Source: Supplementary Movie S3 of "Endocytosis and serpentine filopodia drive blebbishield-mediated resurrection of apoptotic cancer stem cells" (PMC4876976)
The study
The authors work with human RT4 bladder cancer cells (parental line, RT4P). Earlier work described 'blebbishields', structures that apoptotic cancer stem cells build from their apoptotic bodies and that can go on to form spheres. The paper tests what endocytosis, filopodia and VEGF signalling do in this process.

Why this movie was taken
It is a comparison using ordinary RT4P cells, not blebbishields. The cells were detached with trypsin, put back in culture medium and filmed by time-lapse. Two panels side by side, labelled in the frames: left, RT4P-Control; right, RT4P-VEGF-A NAb (neutralizing antibody to VEGF-A). The methods text instead mentions recombinant VEGF for this experiment; the frame labels and main text say neutralizing antibody. There is no fluorescent marker; the greyscale images look like phase contrast, though the paper does not say so for this movie. The green is only lettering. Frame interval, total duration and scale are not given.

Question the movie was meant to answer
Does neutralizing VEGF-A affect whether, or how fast, trypsinized RT4P cells reattach to the substratum?

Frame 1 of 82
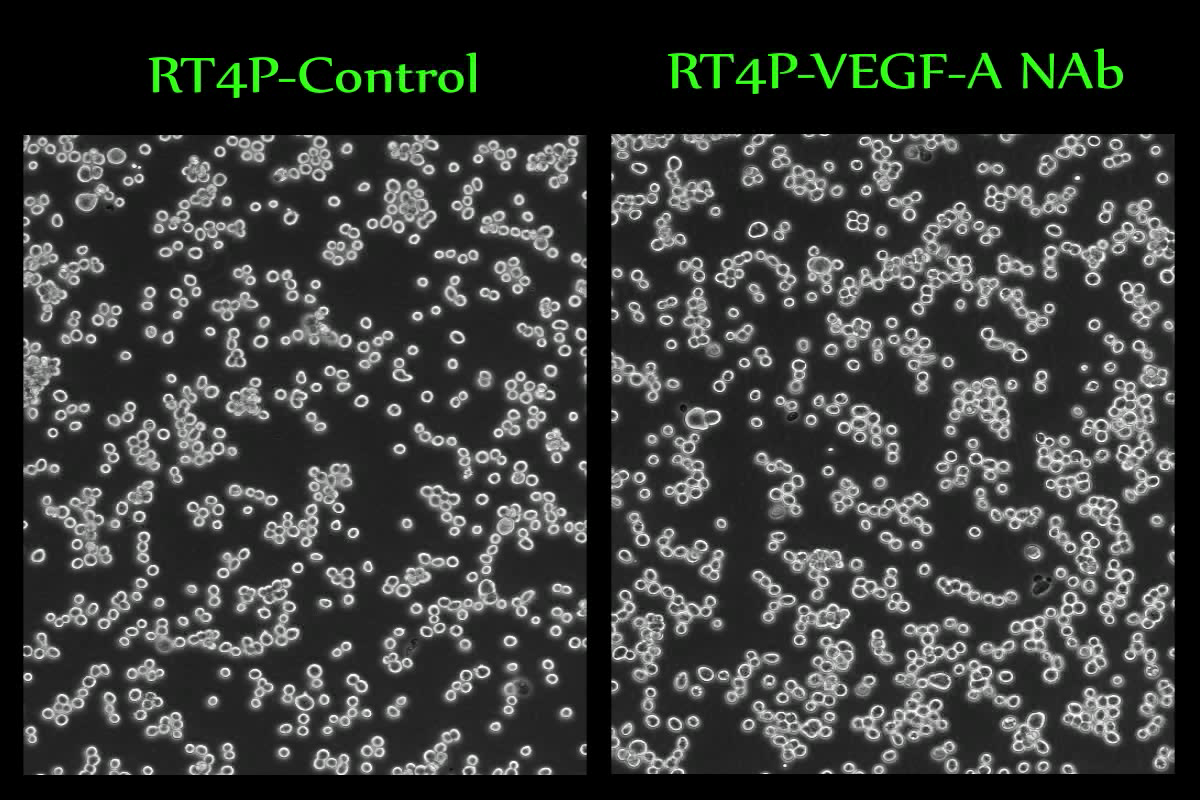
The RT4P cells have just lost their grip on the substratum and sit as rounded bodies, before visible spreading. RT4 is an epithelial bladder tumour line that normally grows as flat, cohesive islands, held to the dish by integrins and to each other largely by E-cadherin. Trypsin cuts the matrix and surface proteins that anchor the cells, and cortical actomyosin tension then pulls them round. Back in medium, such cells typically settle, bind adsorbed matrix or serum proteins through integrins, and push out actin-driven protrusions to flatten. Tumour cells can secrete VEGF-A and respond to it through VEGFR2 or neuropilin, which can feed into Src, FAK and PI3K signalling. The antibody should trap extracellular VEGF-A, testing whether that loop supports reattachment.

In both conditions nearly every cell is round with a bright rim, as expected of thick, unspread cells in what is probably phase contrast, and I see no clear lamellae. Many cells already touch in pairs, chains and clumps, through incomplete dissociation, chance contact or early re-adhesion; one frame cannot separate these. The antibody field looks more crowded, which matters because neighbour contact could itself alter spreading. Roundness alone does not show whether the first integrin bonds have formed.

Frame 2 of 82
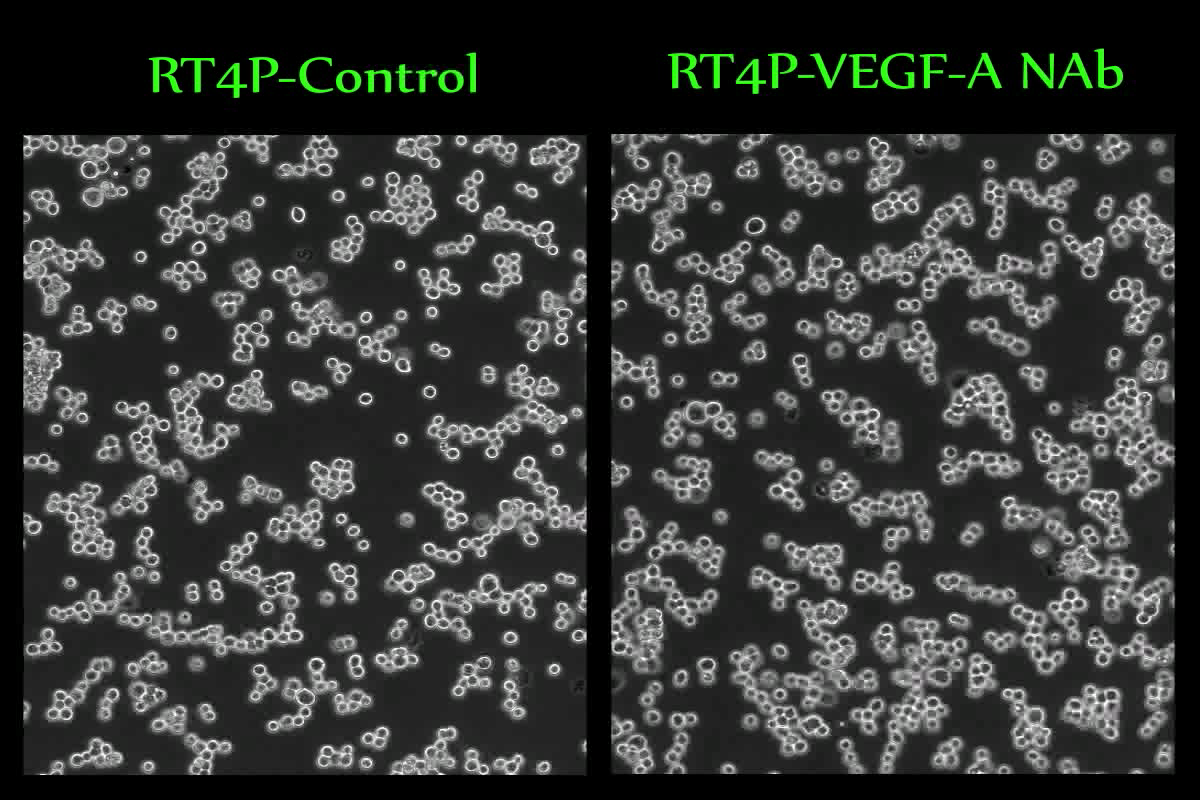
The RT4P cells are joining each other before they visibly spread on the dish. In the control, many cells that were single or loosely spaced have gathered into chains and compact clusters, leaving wider cell-free gaps. So at least some of the contacts are new and not just leftovers of incomplete dissociation. Such displacement suggests that many cells are still weakly anchored: convection or settling could bring them together, with short protrusions perhaps pulling neighbours closer. Surviving or re-exposed E-cadherin probably holds them once they touch, although nothing here labels it.

The antibody-treated cells also pack into tighter chains and clumps, so neutralizing VEGF-A does not prevent this early aggregation; their greater starting density makes a rate comparison unsafe. Nearly all cells in both conditions remain round, without clear lamellae. Some rims have become softer and hazier, but cells sitting at different heights, or a focus shift, could cause that, so I would not call it spreading.

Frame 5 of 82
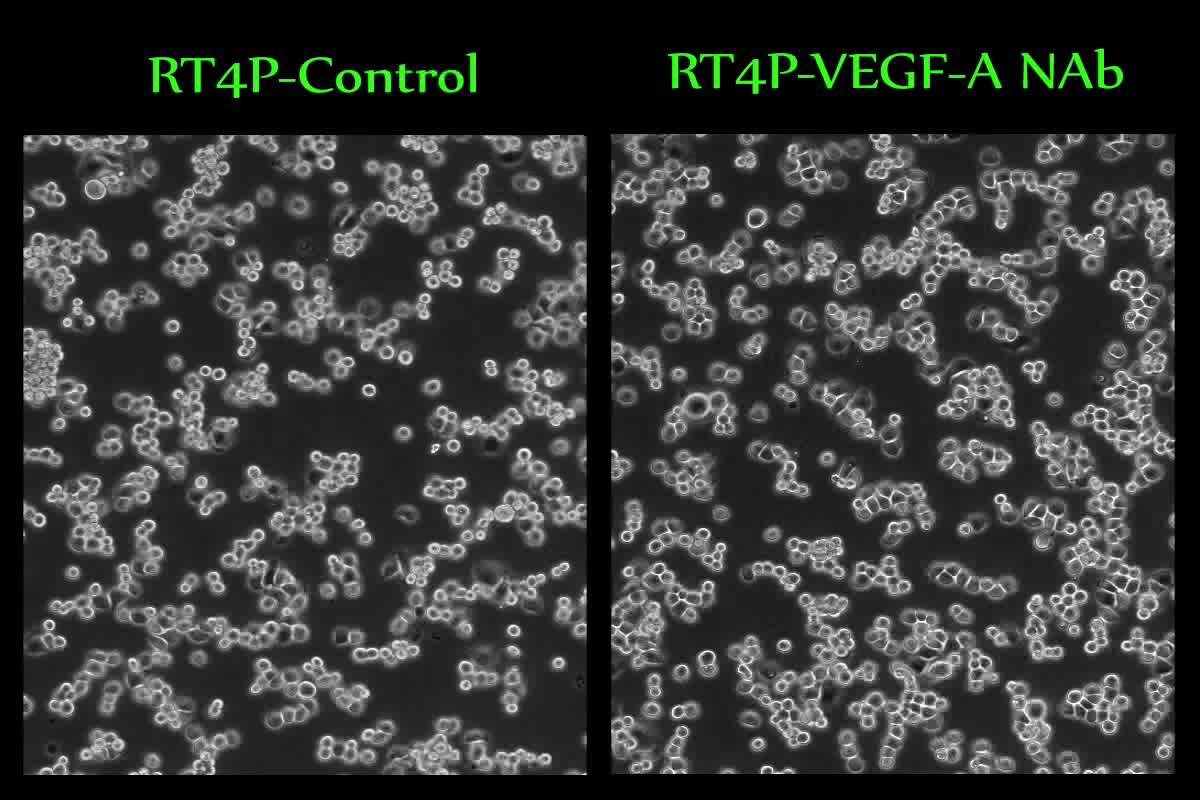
The RT4P cells have begun to flatten and to widen their contacts with neighbours. In many pairs, chains and clumps, touching spheres have become broader, greyer cells meeting along straight, bright borders. Such borders are expected when adhesion, probably through E-cadherin, outcompetes cortical tension at the contact. The larger footprint, with cells covering about 10 to 20% more of the dish than at frame 2 in both conditions, suggests that integrin-based adhesion and actin-driven spreading are also under way. Most clusters have kept their places relative to one another while changing shape, as anchored cells would.

Both conditions start this together. Flattened control cells with straight borders are already plain at frame 3, when the antibody field is still hazy; at frame 4 the focus changes abruptly, sharpening the antibody cells and blurring the control. Straight borders therefore look more widespread with antibody at frame 5, but that contrast is largely focus, perhaps helped by crowding, and is not evidence of faster spreading. Neutralizing VEGF-A does not block early spreading here.

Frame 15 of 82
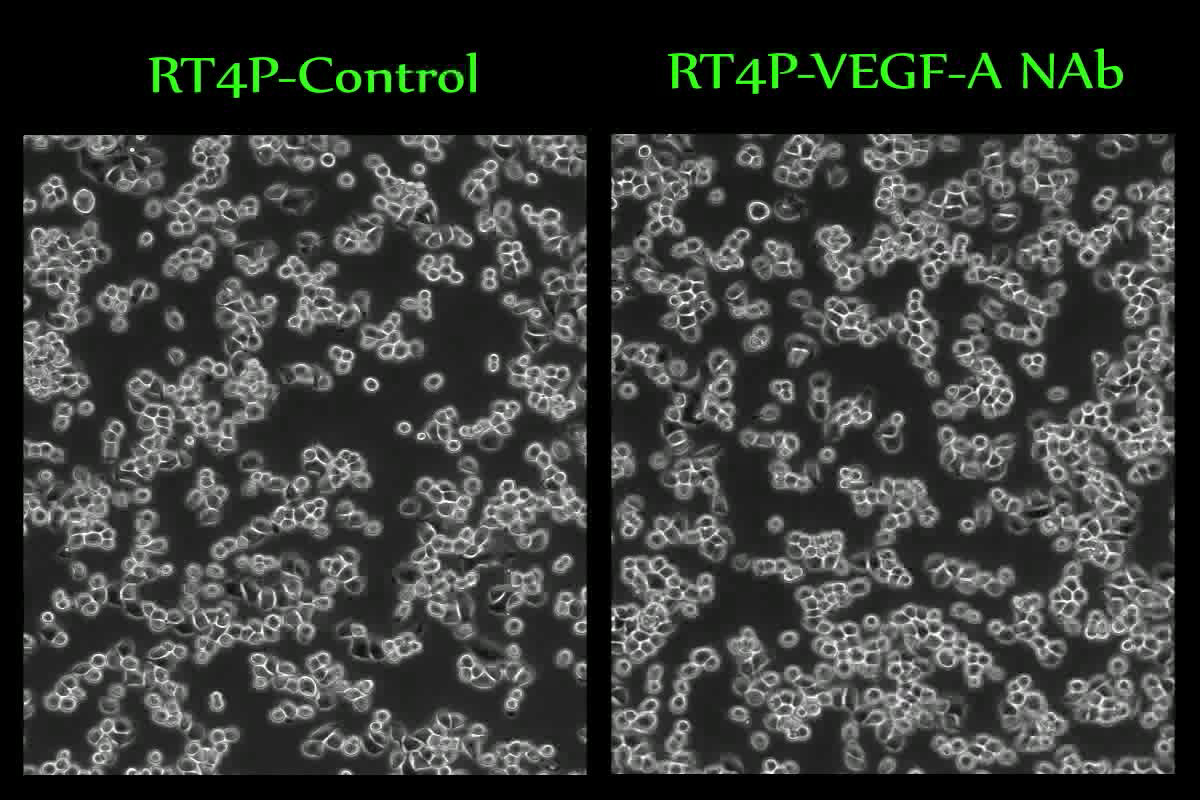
The RT4P cells are turning loose aggregates into small epithelial islands, at much the same pace in both conditions. Straight, bright borders now run through most clusters, and several neighbouring control clusters have linked up. The area covered by cells grows by roughly 15% over this interval with or without antibody, so each cell is taking up more of the dish. The antibody-treated cells also rearrange: chains fold into compact clumps, and one broad clump narrows gradually into a curved band. Clusters are therefore not fixed in place; cell-cell adhesion and actomyosin tension can probably still reshape them while their grip on the dish is being built.

In both conditions some cells, mostly in or beside clusters, now have dark, thin-looking areas, as expected where a cell flattens firmly onto the substratum. Most cells remain thick and bright-rimmed, and several isolated ones are still round, so spreading is far from complete. I see no sign that neutralizing VEGF-A slows reattachment, although the denser antibody field makes a fine comparison of rates unsafe.

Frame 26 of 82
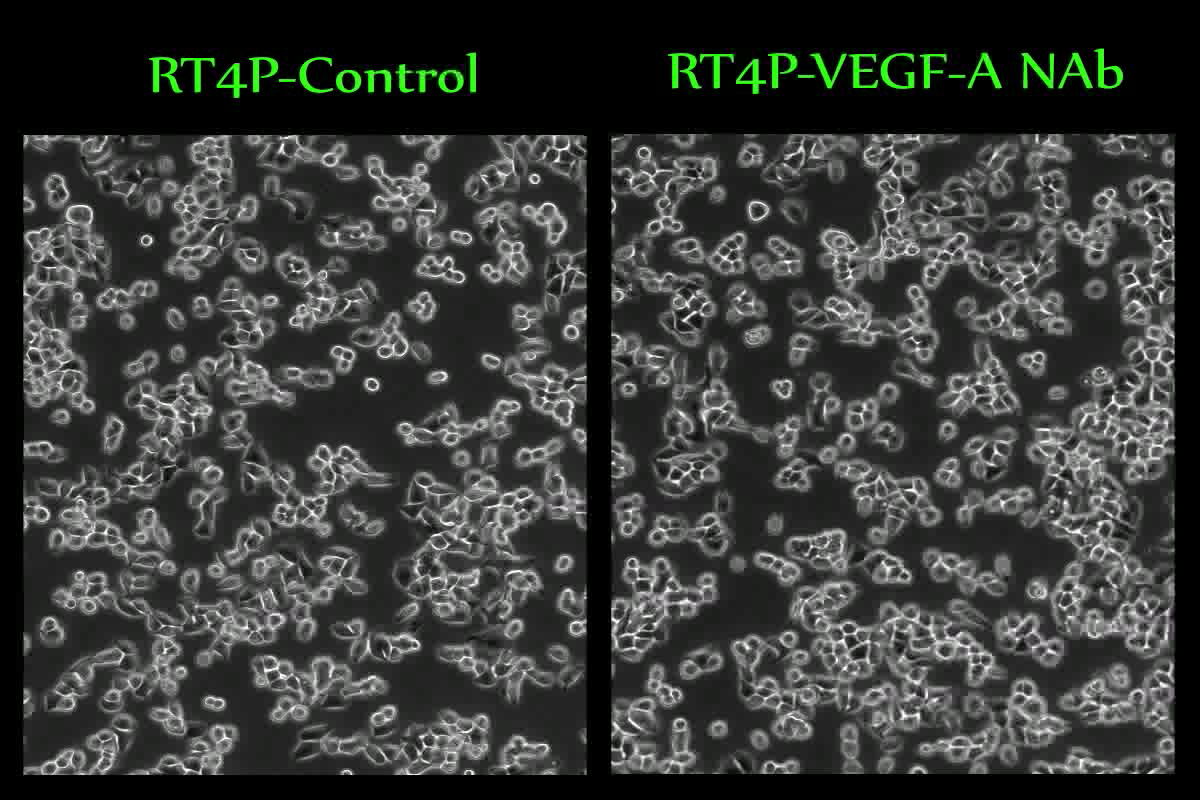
The RT4P cells are moving from rounded adhesion to active, polarized spreading. In both conditions, cells at cluster margins lengthen into spindles or pull out tapered ends, and cells within clusters become angular and polygonal, with more dark, thin areas between bright borders. A cell holds such a shape only if it grips the dish or a neighbour at separate points and pulls between them, so integrin adhesions and actin protrusion are probably now resisting the cortical tension that kept it round. Covered area levels off within this interval in both conditions, so outward spreading is giving way to changes in shape and thickness.

Among antibody-treated cells, one cluster draws out toward the group above it, then settles into a tapering shape, while a nearby cell stays spindle-shaped once it has stretched. Neutralizing VEGF-A therefore does not prevent polarized protrusion, and control cells look similarly elongated. Some isolated cells and small compact groups remain round in both, suggesting uneven recovery from trypsin or differing adhesive capacity.

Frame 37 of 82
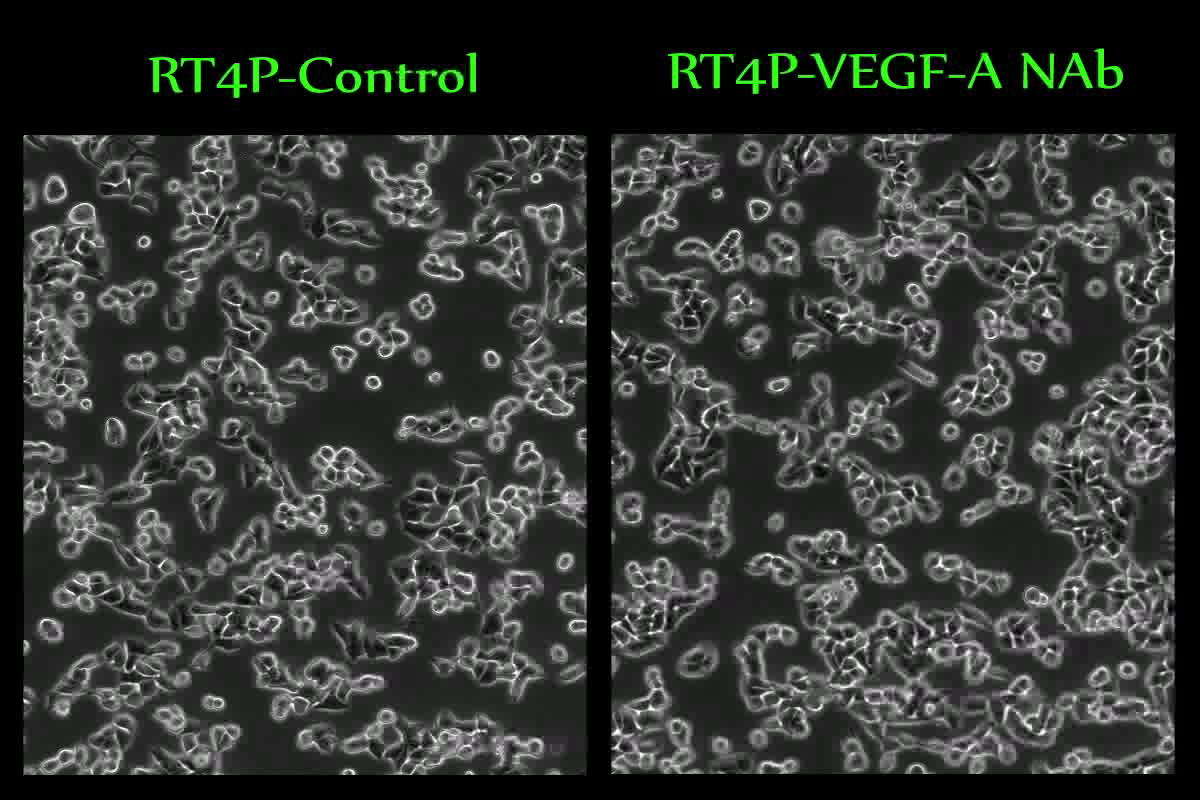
The RT4P cells are now merging their clusters into flatter, continuous islands, mainly by thinning and rearranging, since the area they cover has stopped growing in both conditions. In the control, a large cluster opens into a sheet of broad, dark, polygonal cells, while elongated cells link neighbouring groups into strands. Among antibody-treated cells, a flattened cluster joins the group above it to form one island, and part of the crowded column draws into a narrow neck between two broader masses. Junctions probably transmit actomyosin pulling across several cells, while integrin adhesions let the edges hold.

Cells have also begun to divide. Several control cells round up for a few frames, become a bright pair and flatten again beside their neighbours; at the edge of the antibody-treated island one cell rounds and has just become a pair. Rounding, doubling and re-flattening are best explained by mitosis, so these cells are attached, cycling and able to re-adhere. Neutralizing VEGF-A shows no clear delay relative to control. Isolated round cells persist in both, and one antibody-treated trio becomes more compact instead of spreading, so neighbour contact is not sufficient for flattening.

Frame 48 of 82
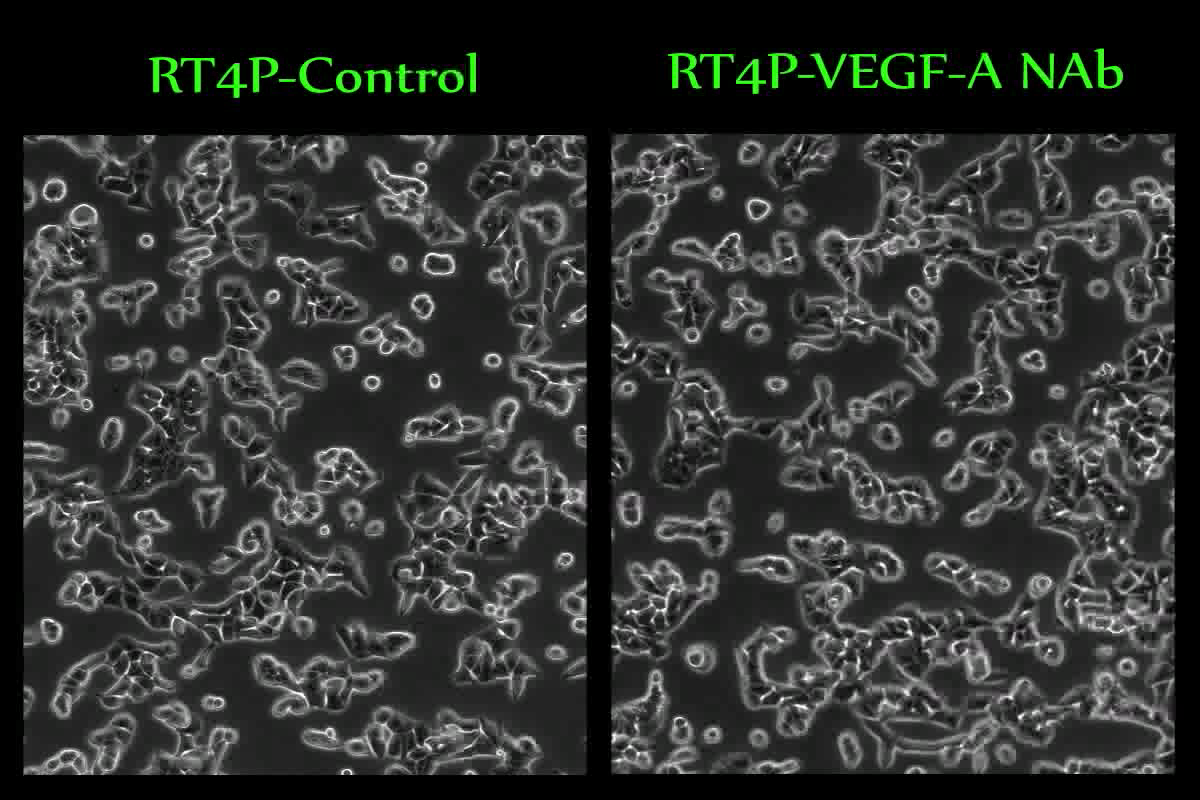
The RT4P islands are consolidating: cells keep thinning, but groups also pull together, so outlines become smoother and gaps between cords clearer. In the control, a ragged cluster becomes a compact, dark, continuous island, and two neighbouring strands fuse into one curved band. The broad control sheet I described earlier does not simply keep spreading. Part of it becomes a tighter group of elongated and angular cells that joins the cluster below, so flattening is partly reversible. Probably actomyosin tension, carried across cadherin junctions, draws cells together wherever it exceeds their grip on the dish.

Antibody-treated cells do the same. Their crowded lower mass resolves into cords around cell-free spaces, a compact cluster lengthens to meet the group above, and a narrow bridge between two islands holds. Division continues alongside: the antibody-treated pair seen at the last step flattens back into its island, and beneath the control cluster a stretched cell rounds up and has just become a pair. Neutralizing VEGF-A therefore leaves attachment, linking and collective remodelling intact, with no evident lag. Persistent isolated round cells in both conditions suggest that incomplete spreading is not specific to the antibody.

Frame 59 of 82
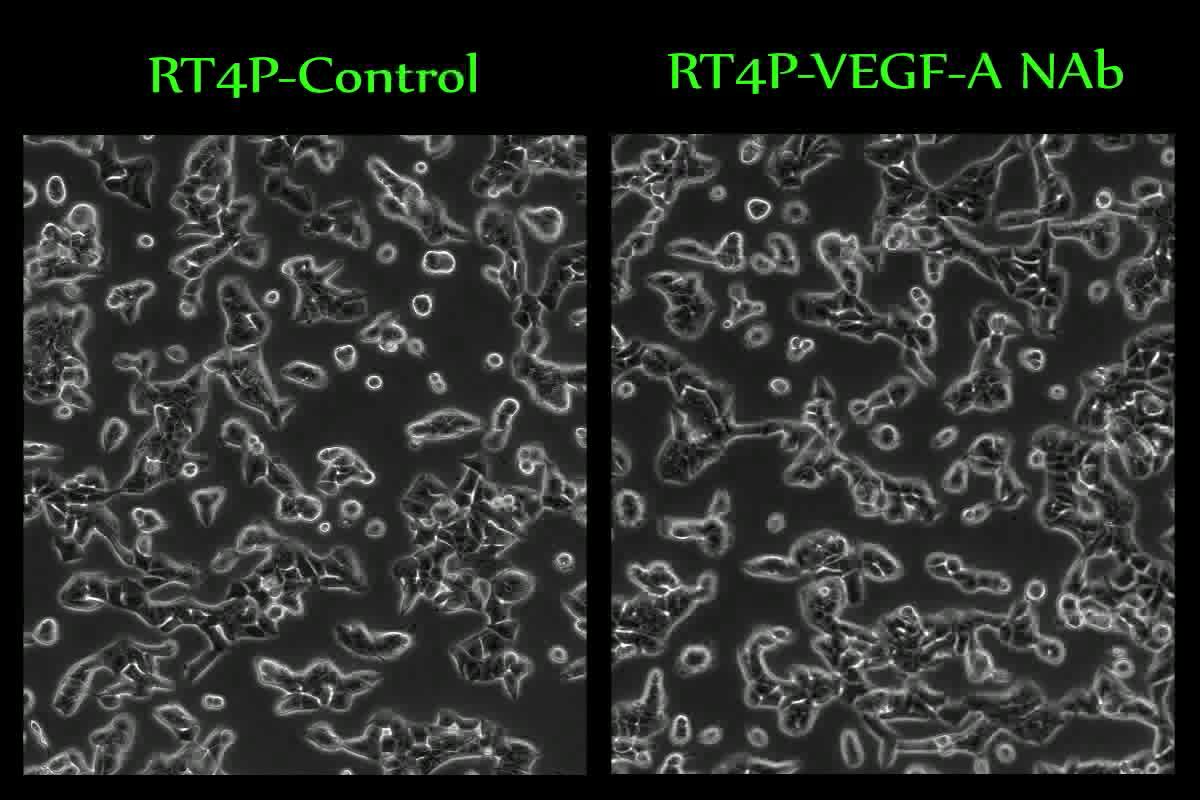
The RT4P islands are flattening while coming under clearer tension. Among antibody-treated cells, the upper island opens gradually into a broad, dark sheet with concave edges drawn between corners. The bridge to the left-hand island holds as a narrow strand, and the group at its other end links with the curved cluster below. Such edges suggest integrin adhesions anchoring the corners while actomyosin cables pull between them. The crowded column also darkens, as expected of thinner cells.

Control islands behave similarly: a strand between two groups narrows to a neck, and margins become more angular. Neutralizing VEGF-A therefore still shows no evident cost to anchorage or collective remodelling.

Division is visible with the antibody too. A cell within a narrow cord rounds up, becomes a pair and flattens back into the cord within about ten frames. A stretched cell beneath an island rounds up near frame 56, pulling off its long process, and by frame 58 is a bright pair lying against a rounded neighbour; its re-spreading is not yet visible, but the course matches. Many isolated round cells remain in both conditions.

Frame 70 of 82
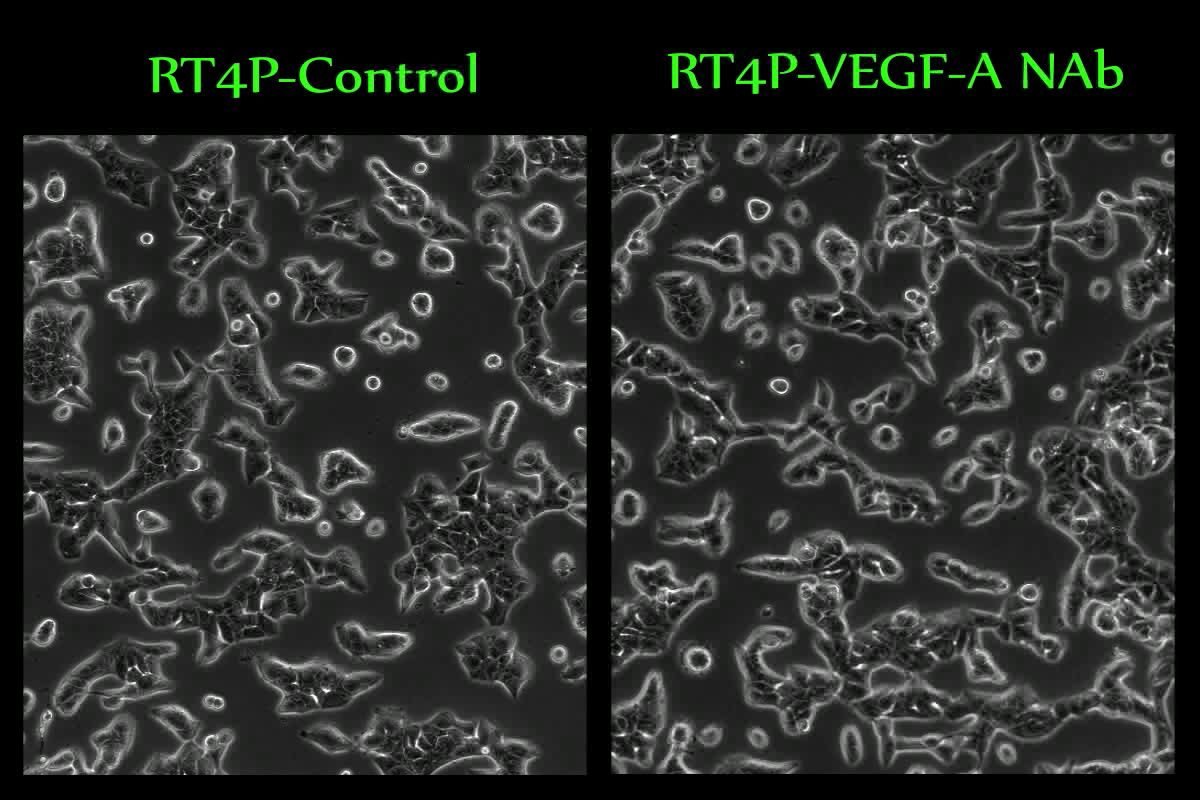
The RT4P islands are maturing from cords of stretched cells into more closed epithelial sheets. In the control, the large ragged group that had drawn tight loses most of its internal gaps and becomes a continuous mosaic of thin, polygonal cells. Junctions are probably sealing and sharing tension evenly, so spindle shapes relax into polygons.

Division and contact breakage meet at one place. Where the control sheet joins a smaller group below, a triangular cell beside the connection rounds up at frame 63 and is a bright pair at frame 65. As it rounds, the remaining neck thins to a thread, which parts by about frame 67, and the lower group compacts into its own island while the pair flattens into it. Loss of that cell's spread contacts probably left the neck too weak for the tension across it. By frame 70 a dark, flat process from the sheet has advanced almost to the small island again.

Antibody-treated cells follow a similar course. The crowded column smooths, the upper sheet keeps its concave edges and corners, and the narrow bridge persists, while the island at the bridge's left end lets go along one side and draws into a narrower shape. I see no deficit from neutralizing VEGF-A; isolated round cells remain in both conditions.

